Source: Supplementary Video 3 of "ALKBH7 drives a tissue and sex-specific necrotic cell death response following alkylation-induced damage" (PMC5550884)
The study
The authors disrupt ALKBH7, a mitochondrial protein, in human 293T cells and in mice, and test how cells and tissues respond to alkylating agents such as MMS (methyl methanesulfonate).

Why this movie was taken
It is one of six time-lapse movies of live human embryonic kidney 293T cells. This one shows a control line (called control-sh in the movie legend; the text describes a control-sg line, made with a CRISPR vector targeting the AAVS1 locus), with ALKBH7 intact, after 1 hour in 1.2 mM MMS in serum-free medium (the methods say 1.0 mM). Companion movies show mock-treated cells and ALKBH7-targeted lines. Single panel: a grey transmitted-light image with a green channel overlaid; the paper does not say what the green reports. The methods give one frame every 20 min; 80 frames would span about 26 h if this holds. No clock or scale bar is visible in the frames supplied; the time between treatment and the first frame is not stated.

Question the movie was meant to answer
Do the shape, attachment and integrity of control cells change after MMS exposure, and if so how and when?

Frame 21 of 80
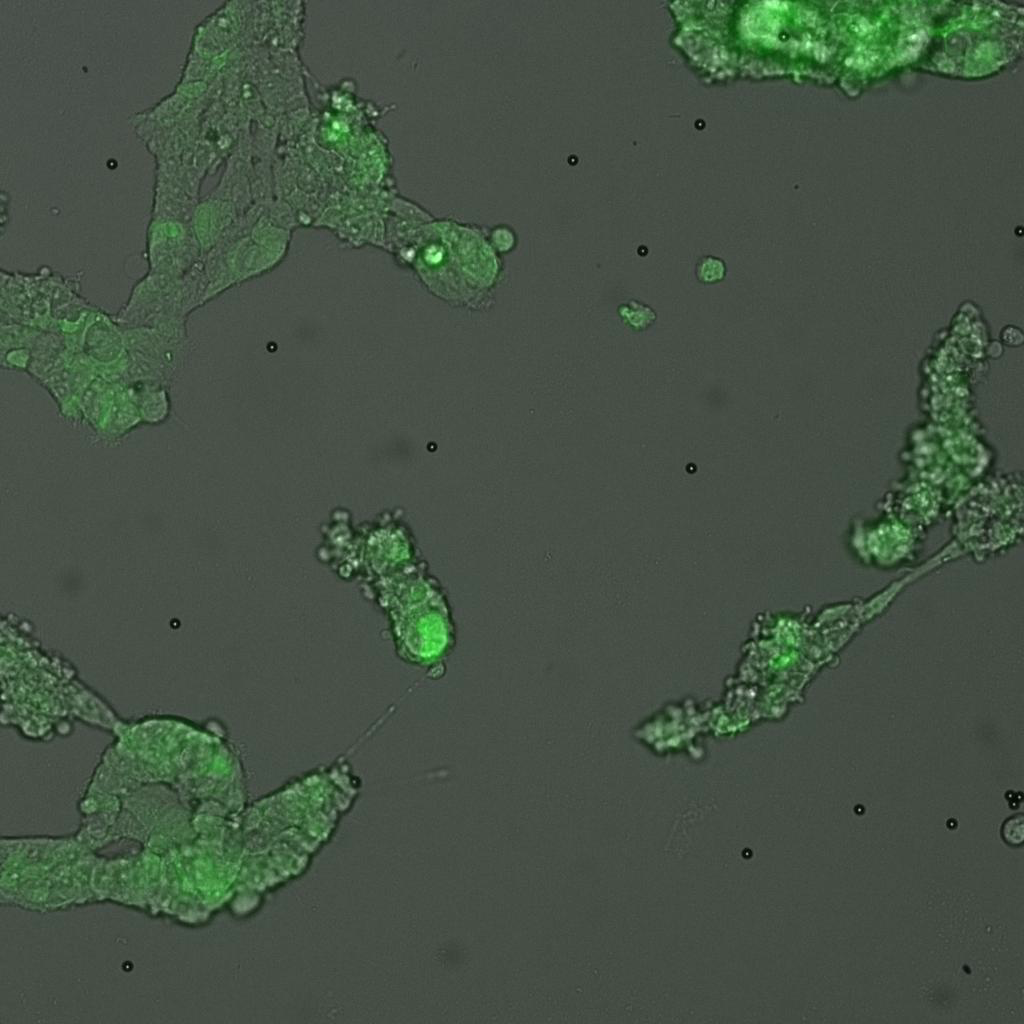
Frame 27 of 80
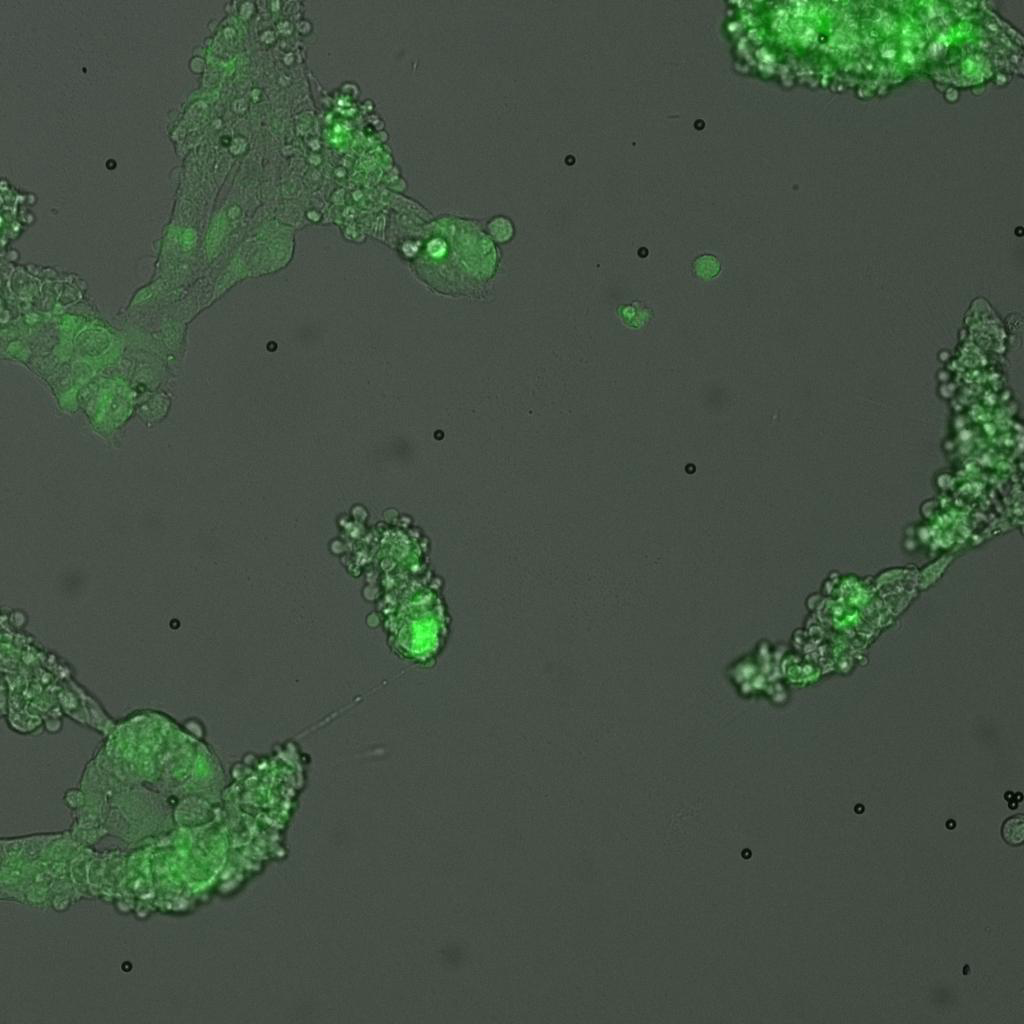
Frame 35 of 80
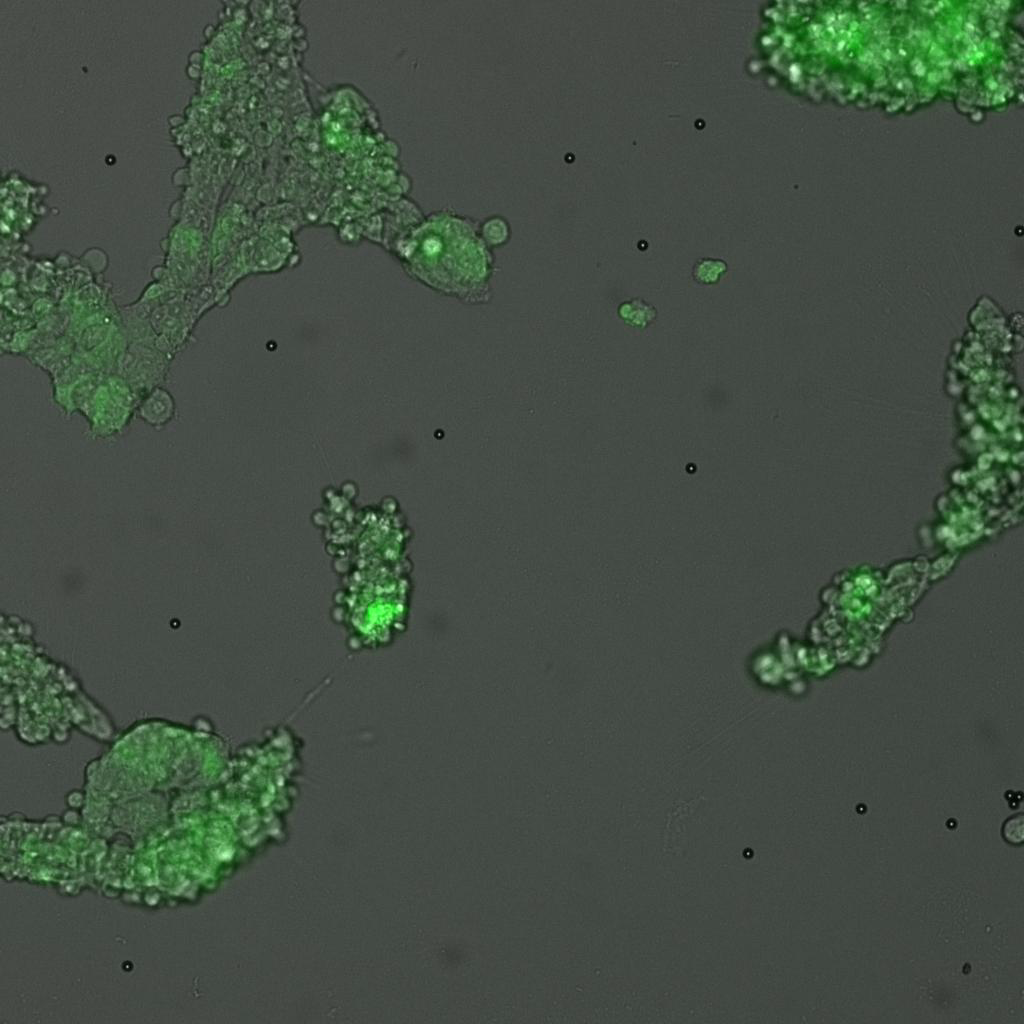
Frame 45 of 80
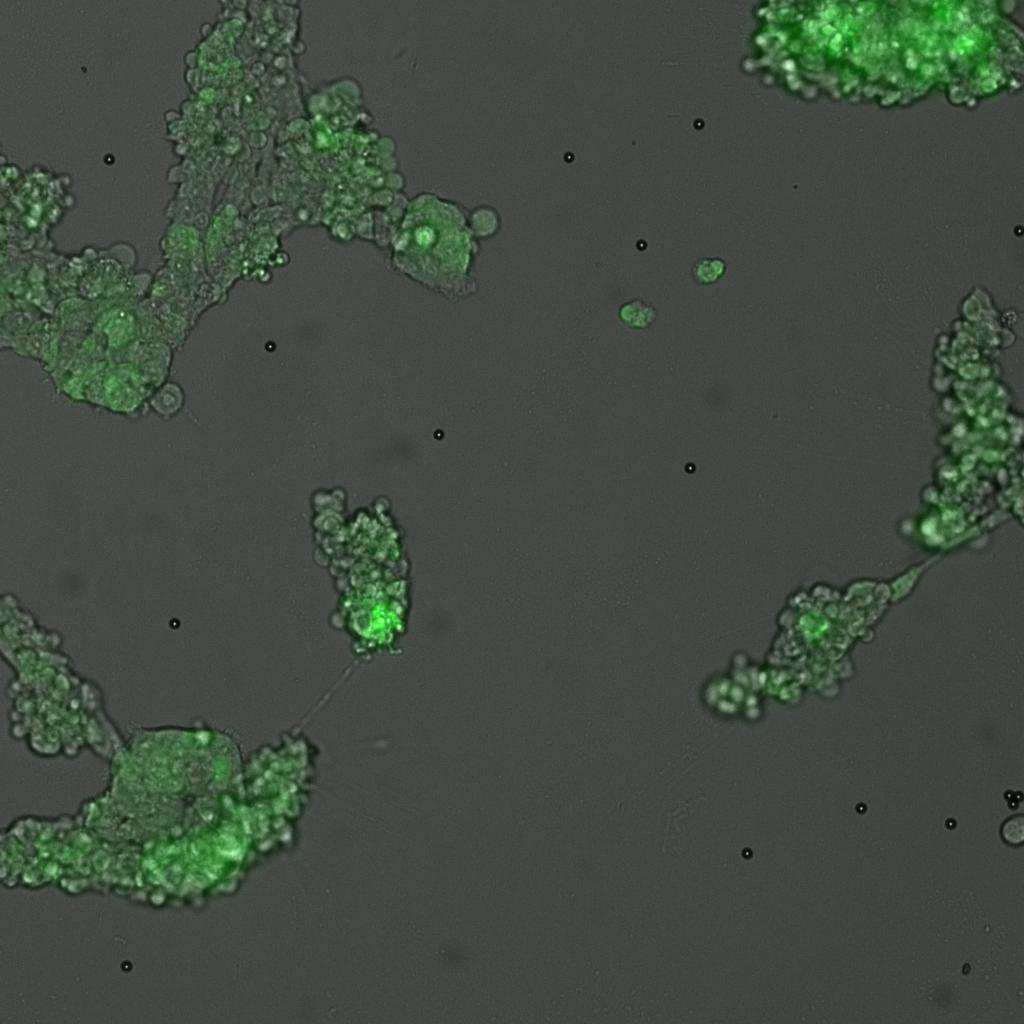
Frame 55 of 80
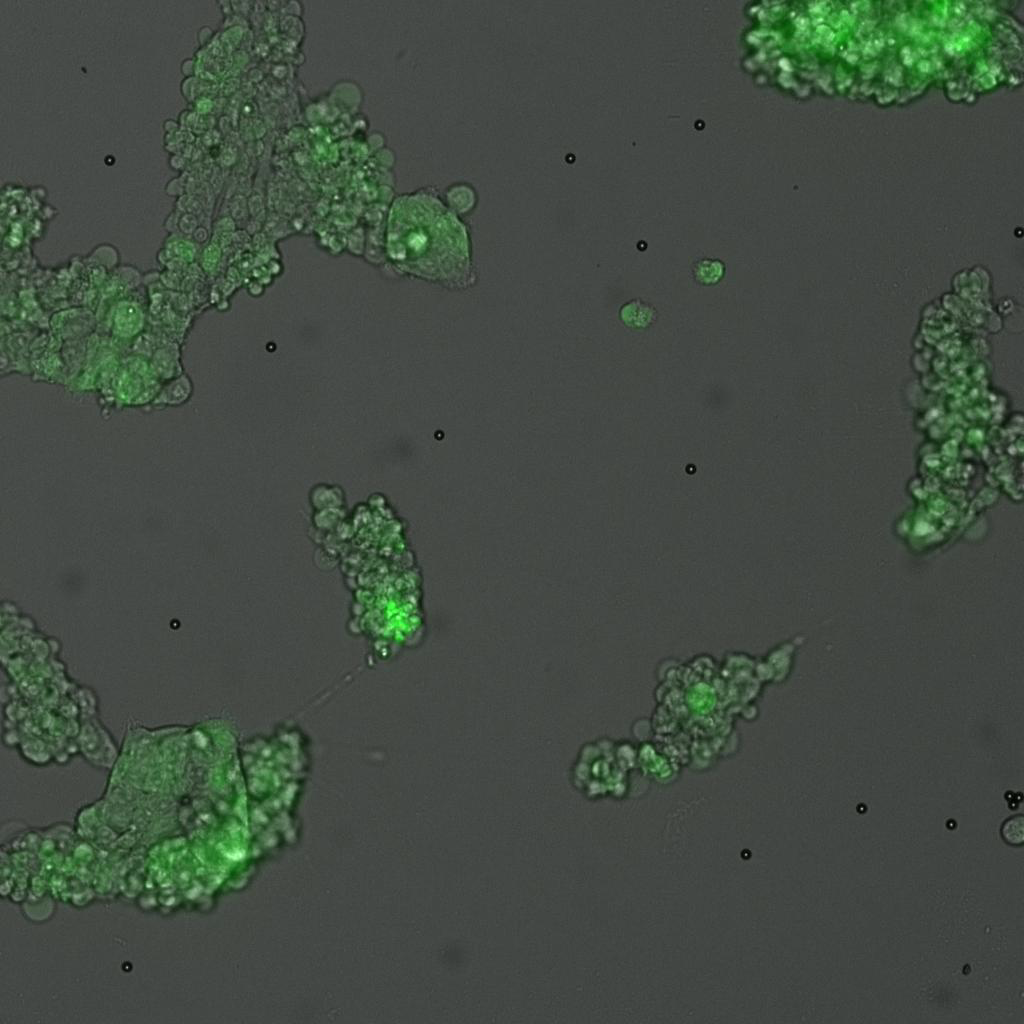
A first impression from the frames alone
The scrap left by the snapped thread stays coupled to the arm as a stiff, non-retracting stump. Note 4 describes a scrap left between the two groups when the thread parted. Across the close-ups it does not stay put on the dish. As the arm tip draws back (about frames 21 to 34) the scrap moves back with it, and as the arm swings outward again (about 57 to 80) it moves out. By eye it keeps nearly the same distance and direction from the tip, while settled dish particles stay fixed. In frames 73 and 80 a thin dark line joins the tip to the scrap. A fluid membrane tether released from tension would normally be pulled back into the cell. A stump that keeps its length for many hours suggests an internal core (actin or microtubules) or a stiffened dead remnant. It sharpens in a focal plane where dish particles blur, so it may hang above the dish; defocus contrast makes this point weak. The stiffness and core are inference.

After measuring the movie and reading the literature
A "snapped" thread probably still joins two cell groups
In one movie, the stub of one thread that seemed to snap between two groups of poisoned human cells kept pointing at the other group for about 20 hours, and averaging frames shows a very faint line across the gap, so the thread probably thinned without fully breaking.

Two tests this reading needs were not run: the faint-line detector on a visible thread and on a truly cut one. No label or cutting experiment exists. The claim covers one thread in one movie.

As two cell groups shrink apart after MMS, the thread between them shows a gap at frame 20. The first reader took the remaining piece for a stiff, free stump.

Part of the observation holds. A bulb-ended line is present in 60 of 60 frames, 21 to 80. It travels with the arm (r = 0.97 in x) while seven dish particles barely move. Two details do not hold: it shortened by about a third before settling at 52.8 +/- 2.1 px from frame 37, and its direction changed by 25 degrees.

That direction argues against a stump fixed to the arm. It follows the end of the distant strand (r = 0.94, 60 frames), and the measured arm axis adds nothing (partial r -0.05). Between frames 46 and 50 the strand swung about 114 px left and 66 px down; the bulb dropped 12 px and the stump turned from +7 to -3 degrees. The arm edge wandered over 11 px meanwhile but ended 3 px from its start.

A line should then cross the gap. Pooled over 60 frames along the bulb-to-strand path there is one, at 7.3 SD against at most 2.1 on false directions, in both near and far parts. A tail past the bulb in frames 73 and 79, and a broken line in frame 80, fit this by eye.

Evidence against: only 15 of 60 single frames point the right way (chance about 6). The line is weak in frames 48-78, and absent from the far gap in the four refocused frames. Frame-to-frame agreement is poor (r 0.30), as is that of frames 70-80 (0.34). The movements are slow and few, so chance agreement is not excluded.

The best reading, at 0.80, is that the thread thinned without parting. Straightness is then no evidence of stiffness. A filament core, tension and the cause of thinning are untested; slow F-actin growth in HEK293 nanotubes makes an actin-poor stretch conceivable only.

The source text read, Figure 1 and the supplement passages mention no threads. Suspended elastic nanotubes in HEK293 cells are known, as are nanotubes from apoptotic cells. Left as new is one possible link of about 20 h between two blebbing groups. No clear repeat was found in five other movies; Video 2 holds one untracked candidate.

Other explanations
1) Free stiff stump with an actin or microtubule core (first reader). For: length steady in frames 37-80; a core in the thick part is not excluded. Against: stump direction follows the strand, not the measured arm axis, and a faint line continues beyond the bulb. Probability 0.09.
2) Free stump on a pivot, aligned by medium flow, possibly flow caused by the strand's own movement. For: could give the 46-50 turn. Against: would have to match the strand direction within about 2 deg rms in the 50 clear frames and gives no line across the gap. Flow was not measured. Probability 0.05.
3) Faint line is a processing artefact or other fibres, and the direction match is a coincidence of slow movements. For: weak epochs, no positive control, few independent movements. Against: false-direction and time-rolled nulls stay at or below 2.1 SD. Dish-bound retraction fibres are visible nearby; that they keep their direction is by eye only. Probability 0.06.
4) Scrap stuck to the dish, or stage drift: refuted by tracking. The bulb itself is not noise: 10-36 times the background SD in all 60 frames.

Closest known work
NEAREST: PMC9551289 (opened in passages). HEK293 nanotubes are suspended, straight and elastic, more stable when elongating slower than 0.5 um/min because F-actin inside grows at no more than 0.26 um/min; it cites lifetimes of a few to tens of minutes. Same: cell family, suspended elastic link. Differs: no alkylating agent; here both ends are blebbing groups. What is left as new: one possible link lasting about 20 h between two blebbing groups, with a stub of steady length.
PMC5485076 (opened in passages): apoptotic PC12 cells make nanotubes; 5 of 33 held F-actin, 0 of 10 microtubules. Differs: linked to viable cells, about an hour.
PMC7018976 (opened in passages): theory of beads on nanotubes. Same: bulb on a thin tube. Differs: modelling only.
PMC6244236 (opened in passages): cytoskeleton in urothelial nanotubes, with a suggestion of how they lengthen as cells part.
PMC4490561 (not opened; abstract): beaded protrusions of apoptotic monocytes whose beads shear off; here the bulb stays.

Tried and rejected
Scrap fixed to the dish: rejected; the particle seeds of a check were mis-placed and redone in a check. Bead as root marker: its track jumps and its angles agree less with the strand (r 0.73), so stump angle was measured from the stump itself. A check gave blank panels from an averaging mistake, replaced by a check. Per-frame search for the faint line: 15 of 60 frames only, so pooled tests carry the claim. Stub length against gap: r 0.21 in frames 37-80, so the stub does not stretch with the gap. Arm axis as cause of stump direction: not supported. Not run: detector on a visible and on a cut thread; tracking of the Video 2 case; tracking of the second, visibly joined thread in this movie.

